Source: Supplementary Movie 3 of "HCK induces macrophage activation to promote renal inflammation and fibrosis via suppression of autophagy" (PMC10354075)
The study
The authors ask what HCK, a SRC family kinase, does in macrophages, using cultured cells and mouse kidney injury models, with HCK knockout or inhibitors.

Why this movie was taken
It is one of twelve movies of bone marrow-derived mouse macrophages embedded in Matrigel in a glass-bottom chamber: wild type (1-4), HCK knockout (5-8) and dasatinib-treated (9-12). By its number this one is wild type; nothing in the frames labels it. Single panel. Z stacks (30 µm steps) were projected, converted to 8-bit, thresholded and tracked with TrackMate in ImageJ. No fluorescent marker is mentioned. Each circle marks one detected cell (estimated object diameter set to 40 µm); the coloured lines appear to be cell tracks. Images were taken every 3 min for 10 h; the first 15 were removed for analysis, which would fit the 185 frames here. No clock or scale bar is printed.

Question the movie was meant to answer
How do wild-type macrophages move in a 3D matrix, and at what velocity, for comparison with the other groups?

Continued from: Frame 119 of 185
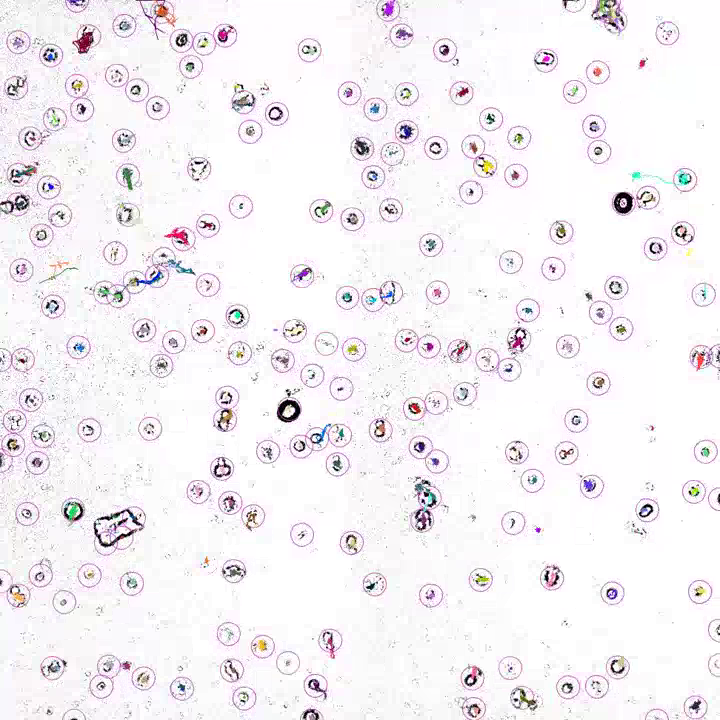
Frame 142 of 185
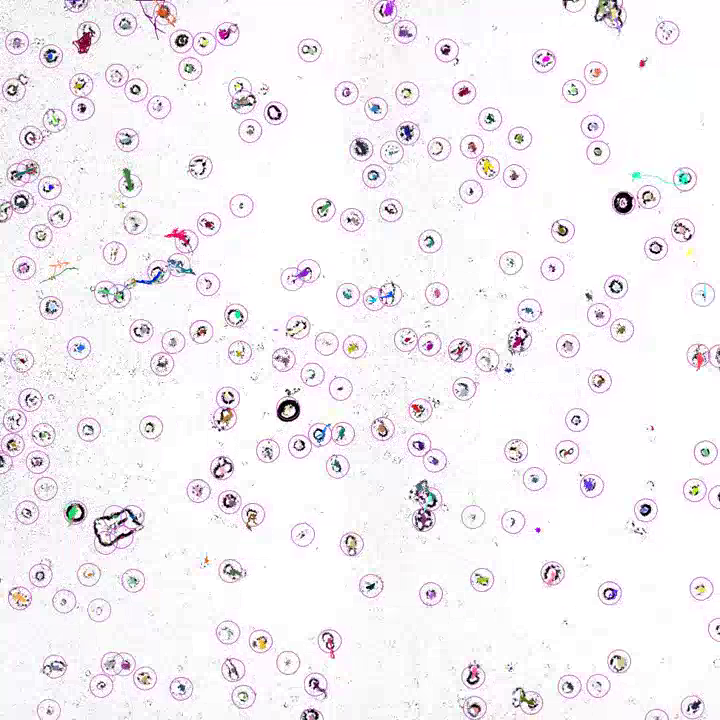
The ring-like macrophage completes its crossing and settles. It covers another 15-20 µm toward the chain in the first 9 minutes, making nearly 60 µm in about 20 minutes together with the move just before, and then wavers by 10-15 µm around its new place. Two circles at frame 127 mark this cell and the stationary speck it has passed, so they do not show a division. Like the earlier fast run, this is a short burst between two long holds.

Beside it, the straight-track cell holds until about frame 134, then moves 25-30 µm back toward the chain by frame 138. Space it has already opened probably resists it least. A faint macrophage near the chain's end drifts about 25 µm back toward the middle of the field.

In the chain itself, the neighbour of the back-stepping cell loses its dark outline by about frame 132 and is not seen clearly again in this interval. It may have moved to another depth or died; the outlines cannot say. The back-stepping cell has paused. A solitary three-cornered cell above the chain becomes rounder, then irregular again, in place, probably through cortical remodelling. The fast macrophage near the dark sphere remains lodged after about five hours.

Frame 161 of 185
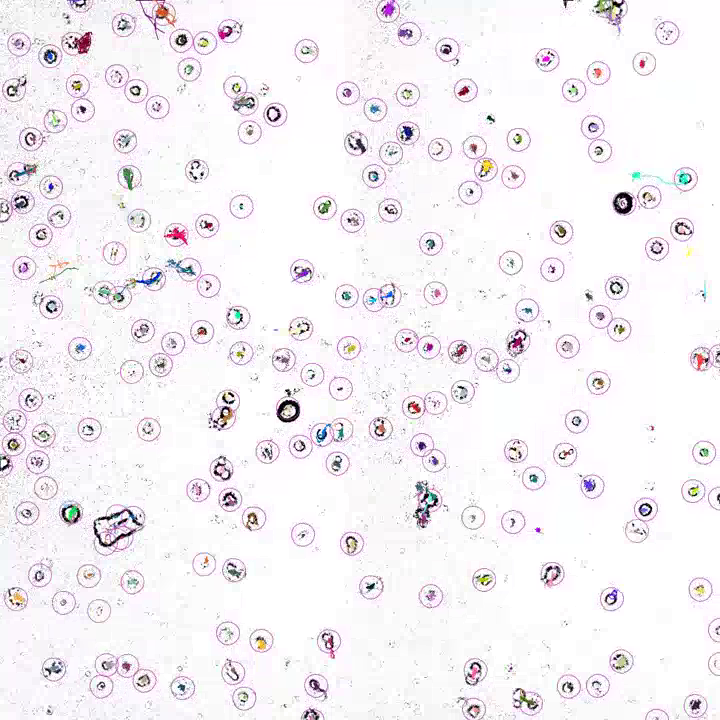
The macrophages continue to shuttle, with long holds broken by short steps. Just above the left-hand chain, the cell with a compact, tangled track stays put for about 48 minutes, although it puts out a long protrusion around frame 150. It then shifts roughly 20 µm the opposite way within the last 9 minutes, at a minimum of about 2 µm per minute, ending as a compact body. The protrusion therefore did not lead its travel; it was probably withdrawn as contraction pulled the body into gel the cell had already loosened.

A faint macrophage beside the chain moves about 25-30 µm away from it, most of it in the first 12 minutes. The straight-track cell above swings along its whole path and back around frames 147-153 and ends about 15 µm farther from the chain. The back-stepping chain cell edges only about 10 µm along its path. Such reversals lengthen a cell's path without dispersing it, so instantaneous speed will overstate how far these cells explore.

Near the clump, the once-triangular macrophage bulges at one side, and by frame 161 a rounded body about 15 µm wide sits against it. This could be a large bleb, a dividing or fragmenting cell, or a neighbour coming into view. The dark macrophage above centre stretches into a slanted, hooked outline while shifting only about 10 µm. The fast macrophage near the dark sphere remains lodged.

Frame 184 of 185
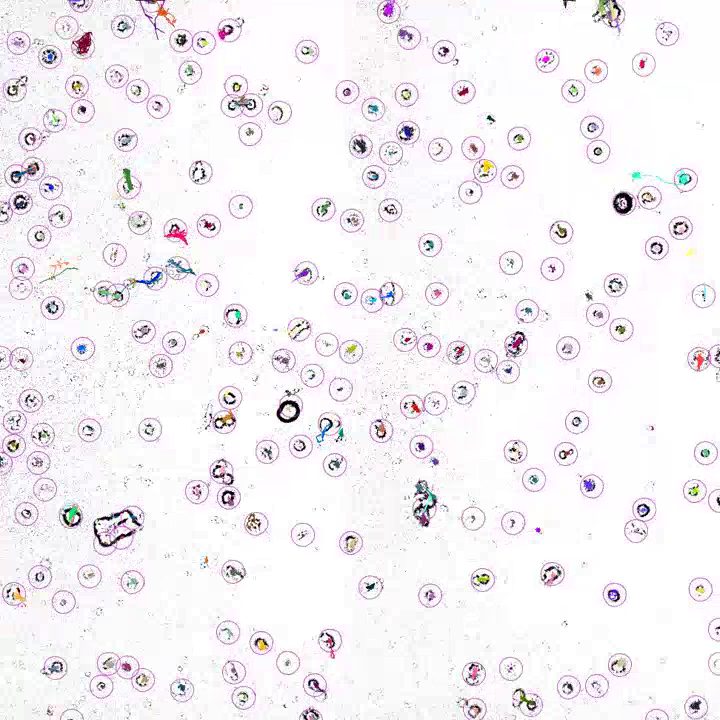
Short reversals and withdrawn protrusions still dominate over these 69 minutes. The straight-track macrophage above the left-hand chain wavers until about frame 169, then moves about 30 µm toward the chain within 9 minutes and stops. A faint macrophage beside the chain returns about 20 µm toward it, mostly by frame 177, while the chain cell nearest it hardly moves. Both movers remain on their old paths, probably because space they have already opened resists them least.

The dark macrophage above centre draws its slanted outline into a compact body by about frame 176, shifting only 10 µm, so its last extension also failed to become travel. Far above the chain, an elongated outline resolves into two rounded bodies about 35 µm apart. It has been two-lobed for hours, so two neighbours becoming distinct is likelier than a new division. A round macrophage beside that pair changes abruptly between frames 182 and 183: its thick, closed outline gives way to a thin arc. It may have burst, flattened or slipped to another depth.

The fast macrophage remains lodged more than seven hours after its run. This presumed wild-type baseline therefore combines long confinement with rare bursts. Mean velocity would include tracking jitter and shuttling, so net displacement would better measure dispersal.

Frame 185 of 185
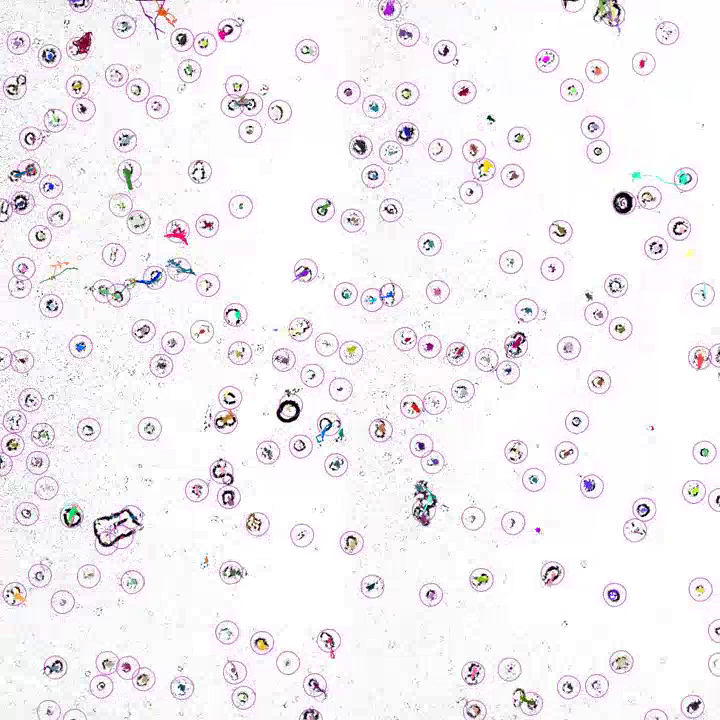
The straight-track macrophage above the left-hand chain was only pausing: in this final 3-minute interval it jumps roughly 25-30 µm away from the chain, back along its existing path. That is about 9 µm per minute, at least as fast as the run near the dark sphere, so that burst now looks less exceptional than I suggested. The faint object behind it and the neighbouring chain cells barely move, arguing against drift. Its outline relocates with the detection and stays compact, so contractile squeezing through space it had already opened is more likely than slow cutting of new gel. Passive slippage, elastic recoil or a detection switch cannot be excluded, because no later frame confirms the step.

Most other macrophages stay in place, and the fast cell near the dark sphere remains lodged. Scattered circles appear or vanish over outlines present in both frames, reflecting detection rather than cell gain, loss or fusion.

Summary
To move through Matrigel, a macrophage must push actin-driven protrusions into the mesh and then bring its body through by force, squeezing or matrix breakdown. Over about 9.2 h, most of these presumed wild-type cells reshaped but travelled little: of the cells that could be followed for most of the movie, half ended within about 4 µm of their start and nine in ten within about 13 µm.

Travel came in bursts. Near a dark sphere, a compact macrophage ran about 60 µm between roughly 1.7 and 1.9 h (frames 35-39), then stayed lodged for over seven hours. Above the left-hand chain, a ring-like macrophage came into view at about 5.2 h and crossed nearly 60 µm between about 5.7 and 6.1 h (frames 115-122), then settled. Around the chain, a few others alternated long pauses with steps of 10-30 µm, often reversing along their old path. One jumped 25-30 µm in the last 3 minutes.

A large object beside a clump, perhaps one macrophage, repeatedly extended and retracted around a held base for 4 h. Its base then let go within 3 minutes (frames 80-81), and it rounded up by 4.6 h and stayed compact to the end. Extension therefore often occurred without migration, probably because the body stayed confined.

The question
Partly answered. These macrophages move intermittently: most jiggle or remodel in place, while a minority shuttle (frames 1-29, 57-80 and 99-185) or make rare longer runs (frames 35-39 and 115-122). Most visible steps ran at 1.5-5 µm per minute; the fastest reached 7-9. These are single examples on a scale inferred from the 40 µm circles. Fewer than one in ten of the well-followed cells ever ranged more than 20 µm, though cells that move fast or fade are under-counted.

The frame-to-frame shift of the circles averages about 0.7 µm per minute, but much of that is jitter, and projection hides vertical travel. Measured the same way, two other wild-type movies and one HCK-knockout movie gave similar values of about 0.4-0.5, so single movies do not separate the groups. This one cannot show any effect of HCK loss or dasatinib, and its wild-type identity is inferred from its number.

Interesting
First, several macrophages near the chain repeatedly reversed along the same paths. One switched between two places about 28 µm apart at least six times (frames 72-185). They may reuse space they have opened; elastic recoil of the gel, or a circle flipping between the ends of a long cell, are alternatives. I am moderately sure of the shuttling, less of its cause. Embedded beads and labelled laminin would show whether a lasting channel forms, and protease inhibitors whether digestion makes it.

Second, the fastest moves were made by compact cells (frames 35-39 and 184-185). This could be amoeboid squeezing, but slippage in fluid, or a detection switch in the second case, remains possible. The distinction matters here: in other work, HCK loss reduces mesenchymal but not amoeboid macrophage migration (PMC4594015), so a mean velocity that mixes the two could hide an HCK effect. Confidence is low to moderate. Faster imaging with an actin reporter, with and without ROCK or myosin inhibition, would test it.

Third, the object beside the clump released its base in one 3-minute step and never extended far again (frames 80-185). It may be one anchored macrophage whose rear attachment failed. Confidence is low, because two cells remain possible and its later health is unknown. Membrane and nuclear labels with finer z steps would count cells; labelled vinculin and a viability dye could reveal adhesions and death.

